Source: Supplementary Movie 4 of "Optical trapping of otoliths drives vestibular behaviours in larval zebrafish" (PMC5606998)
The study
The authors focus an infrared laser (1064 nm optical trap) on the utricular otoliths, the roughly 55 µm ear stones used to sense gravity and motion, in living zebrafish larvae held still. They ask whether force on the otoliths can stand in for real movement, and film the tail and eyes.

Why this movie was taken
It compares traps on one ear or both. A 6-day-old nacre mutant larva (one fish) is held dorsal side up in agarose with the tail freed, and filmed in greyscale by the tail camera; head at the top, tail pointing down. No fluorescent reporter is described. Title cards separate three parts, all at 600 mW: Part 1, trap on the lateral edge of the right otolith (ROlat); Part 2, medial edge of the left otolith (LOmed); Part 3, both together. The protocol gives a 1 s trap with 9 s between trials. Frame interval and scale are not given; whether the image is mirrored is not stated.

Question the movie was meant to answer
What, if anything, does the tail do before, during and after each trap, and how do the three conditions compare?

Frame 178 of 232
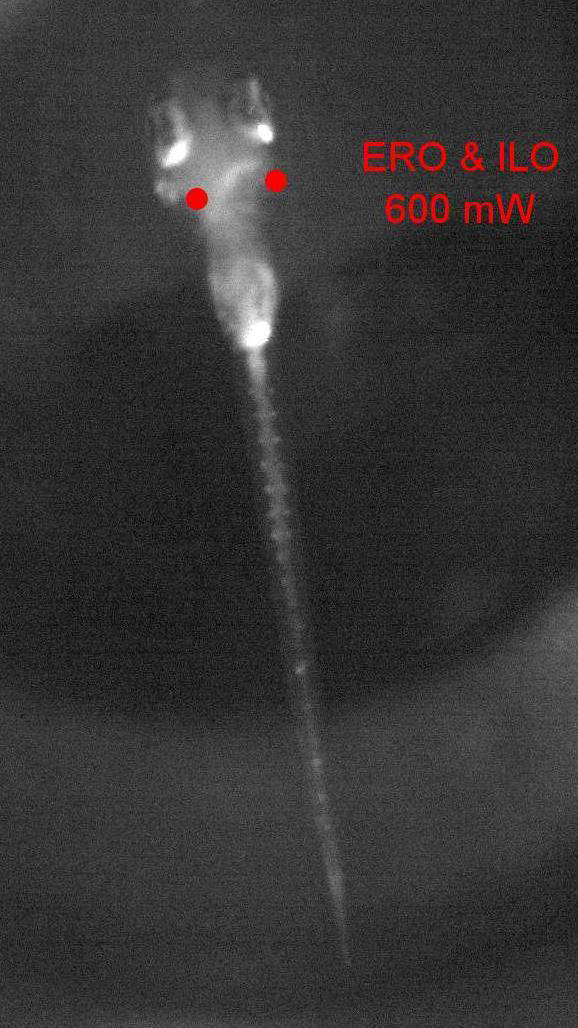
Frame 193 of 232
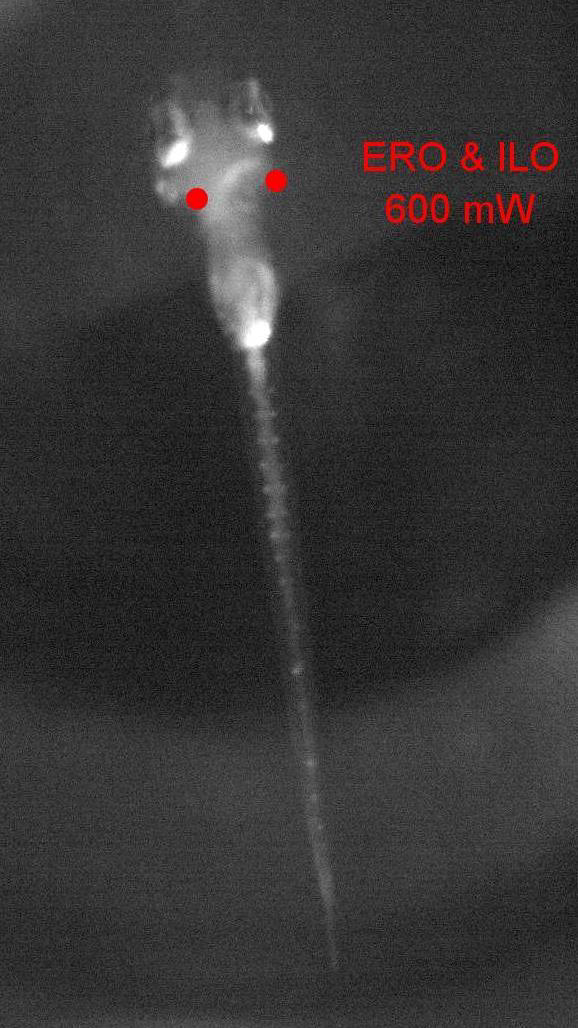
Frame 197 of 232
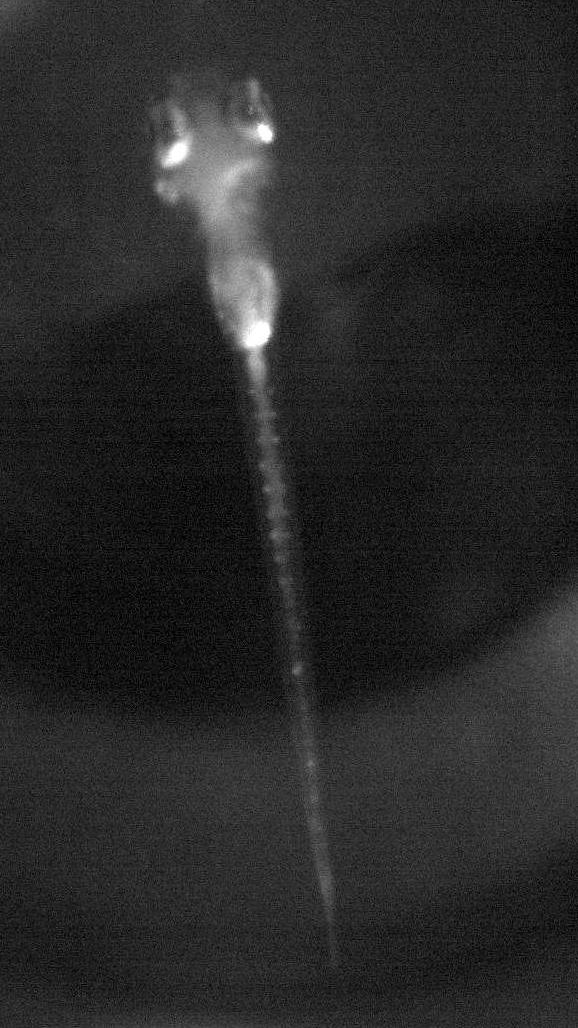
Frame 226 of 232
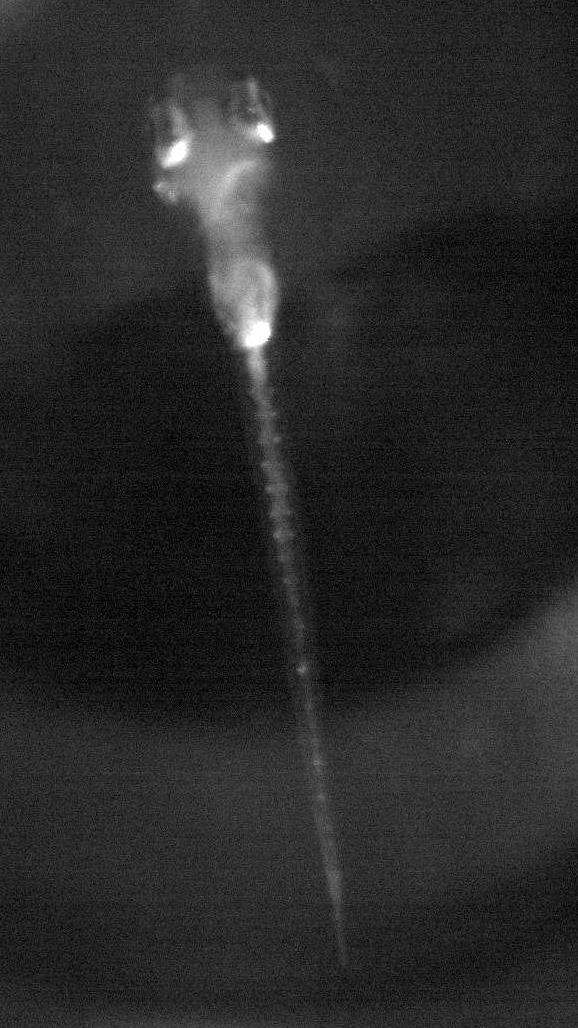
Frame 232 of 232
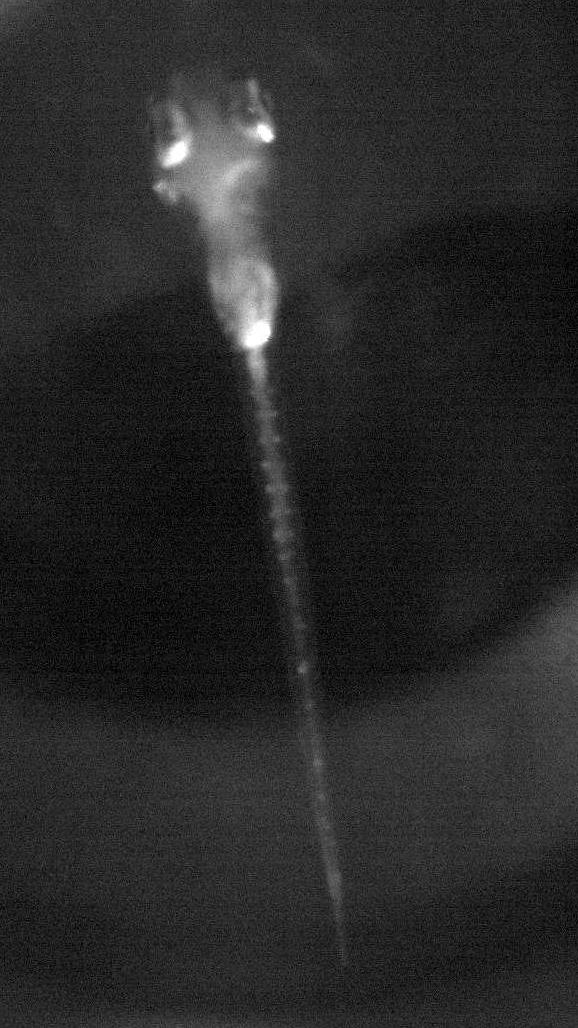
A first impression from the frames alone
The two-ear response is not the sum of the single-ear responses: more leftward during the hold and also after release. Seen: ROlat held about 0.6 degrees left and LOmed about zero, yet both together held about 1 degree. Adding the single-trial off-phases (slowly fading ROlat bend plus LOmed right swing with a long rightward residue) predicts a tail well to the right of baseline at 199 and still somewhat right near 226. The tail instead passed baseline only slightly at 199, was left of it again by 205, and stayed left. The initial rightward jump at release was of similar order to LOmed's, but its slow rightward residue is missing. Inference: central interaction between ears, a subthreshold left input revealed by right drive, or a gain change with motor state. The excess after release suggests that more than a held left-stone input is involved.

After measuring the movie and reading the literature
Two-ear tail bend exceeds sum in one set
In one set of three trials in one larval zebrafish, pulling both ear stones bent the tail further left than the two single-ear trials added together, but the paper already plots this, and among its five fish the excess is inconsistent and in one fish reversed after release.

The test that would settle this, repeated interleaved trials from matched posture compared with their sum, cannot be run: the movie has one fish and one trial per condition, and no other movie has a two-ear trap.

When a larval zebrafish senses a sideways push or roll, it bends its tail to compensate. Here the right ear stone is pulled outward, the left inward, or both together. Does the two-ear bend equal the two one-ear bends added?

Seen: in this set it does not. Two trackers give a held bend of 0.86 deg left for the right ear, 0 to 0.14 for the left ear and 1.27 for both, an excess of about 0.25-0.4 deg. On release the left-ear trial swung 1.7 deg right and kept a long rightward residue. The two-ear trial swung 1.5 deg, passed baseline by 0.25 deg at frame 199, was left again by 201 and stayed left. The sum predicts about 0.4-0.5 deg right at nine frames after release; the tail was 0.47 left. The first reader's observation is confirmed.

Against a lasting separate release effect: measured from each trial's own hold, the excess is about 0.5 deg at nine frames but zero by 29. The late part is simply the hold offset carried over. The left-ear trial was also made while the tail flicked about every seven frames, and the dual trial began 0.75 deg further left than the right-ear trial. Glow lasting 18, 16 and 20 frames prevents exact alignment. Glow gives no sign of extra laser power in the dual trial.

The source paper plots all of this and calls it linear. In Supplementary Fig. 5 the five-fish dual curve sits about 0.2-0.3 deg above the drawn sum during the hold. Read by eye, dual exceeds the sum at onset in 4 of 5 fish, but clearly late in the hold in only 3 of 5; this movie's own Fish 1 is about equal by then. Soon after release 4 of 5 are above and Fish 4 well below; by 2 s only 2 of 5 are above. Fig. 3g finds no significant onset difference between lateral-only and dual. A reviewer asked for the sum; the authors judged it a close match. Supplementary Figs 4, 6 and 7 hold no dual data.

Inferred: state and trial variability, perhaps over a small real early excess, is likeliest (about 65%). Interaction between ears (about 22%) is plausible, since vestibulospinal neurons receive inhibition from both ears, but it is untested. The 2018 brain-imaging paper from this group could not be read.

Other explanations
1. Central interaction between ears (sub-threshold left input, or rectified motor pools): about 22%. For: early excess in 4 of 5 fish at onset and soon after release; five-fish average above the sum; vestibulospinal cells receive inhibition from both ears (PMC10241381). Against: Fish 4 the other way; onset difference not significant; late release is additive in this movie. Untested: no neural data.

2. Non-additive bend mechanics or angle read-out from a shifted posture: about 8%. For: 0.75 deg posture offset. Against: angles are small and two trackers agree. Untested directly.

3. More light in the dual trial: under 5%. Against: dual glow is about 92-95% of the summed single glows in 4 of 4 regions. Glow is only a proxy for power at the stones.

4. Timing mismatch (glow 18/16/20 frames; LOmed falls before the marked end in Fig 3f): can inflate the release peak, not the hold.

5. Tracking artefact or drift: not supported.

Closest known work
Nearest: PMC5606998 (opened, the source). Same experiment, same fish, curves and averaged sum plotted. What is left is only a different reading: the plotted dual curve is not equal to the plotted sum.

PMC10241381 (opened by passages): larval vestibulospinal neurons get strong excitation from the same-side ear and inhibition from both ears. Possible substrate; no tail summation test.

PMC10006170 (opened by passages): vestibular body bend through tangential nucleus and nMLF, with one-sided ablation and activation. No one-ear v two-ear sum in passages read.

PMC7705743 (opened by passages): otolith optical stimulation with one ear removed; bilateral work left for later.

PMC9355653 (abstract only): commissural targets of utricular afferents.

Favre-Bulle et al. 2018 Curr Biol is cited in these papers but was not found in the searches, so it is unchecked.

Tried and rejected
A check ran out of memory and a check failed on a function argument; both redone. Tip segments hit the search limit in the Part 3 hold, so they were left out and a wider ridge tracker was used as check. Rejected: body drift, extra laser power, repeated frames (only title cards are frozen). Alternative LOmed baselines: the excess survives. Hold-referenced release: the late excess does not survive, so the claim of a lasting separate release effect was dropped.

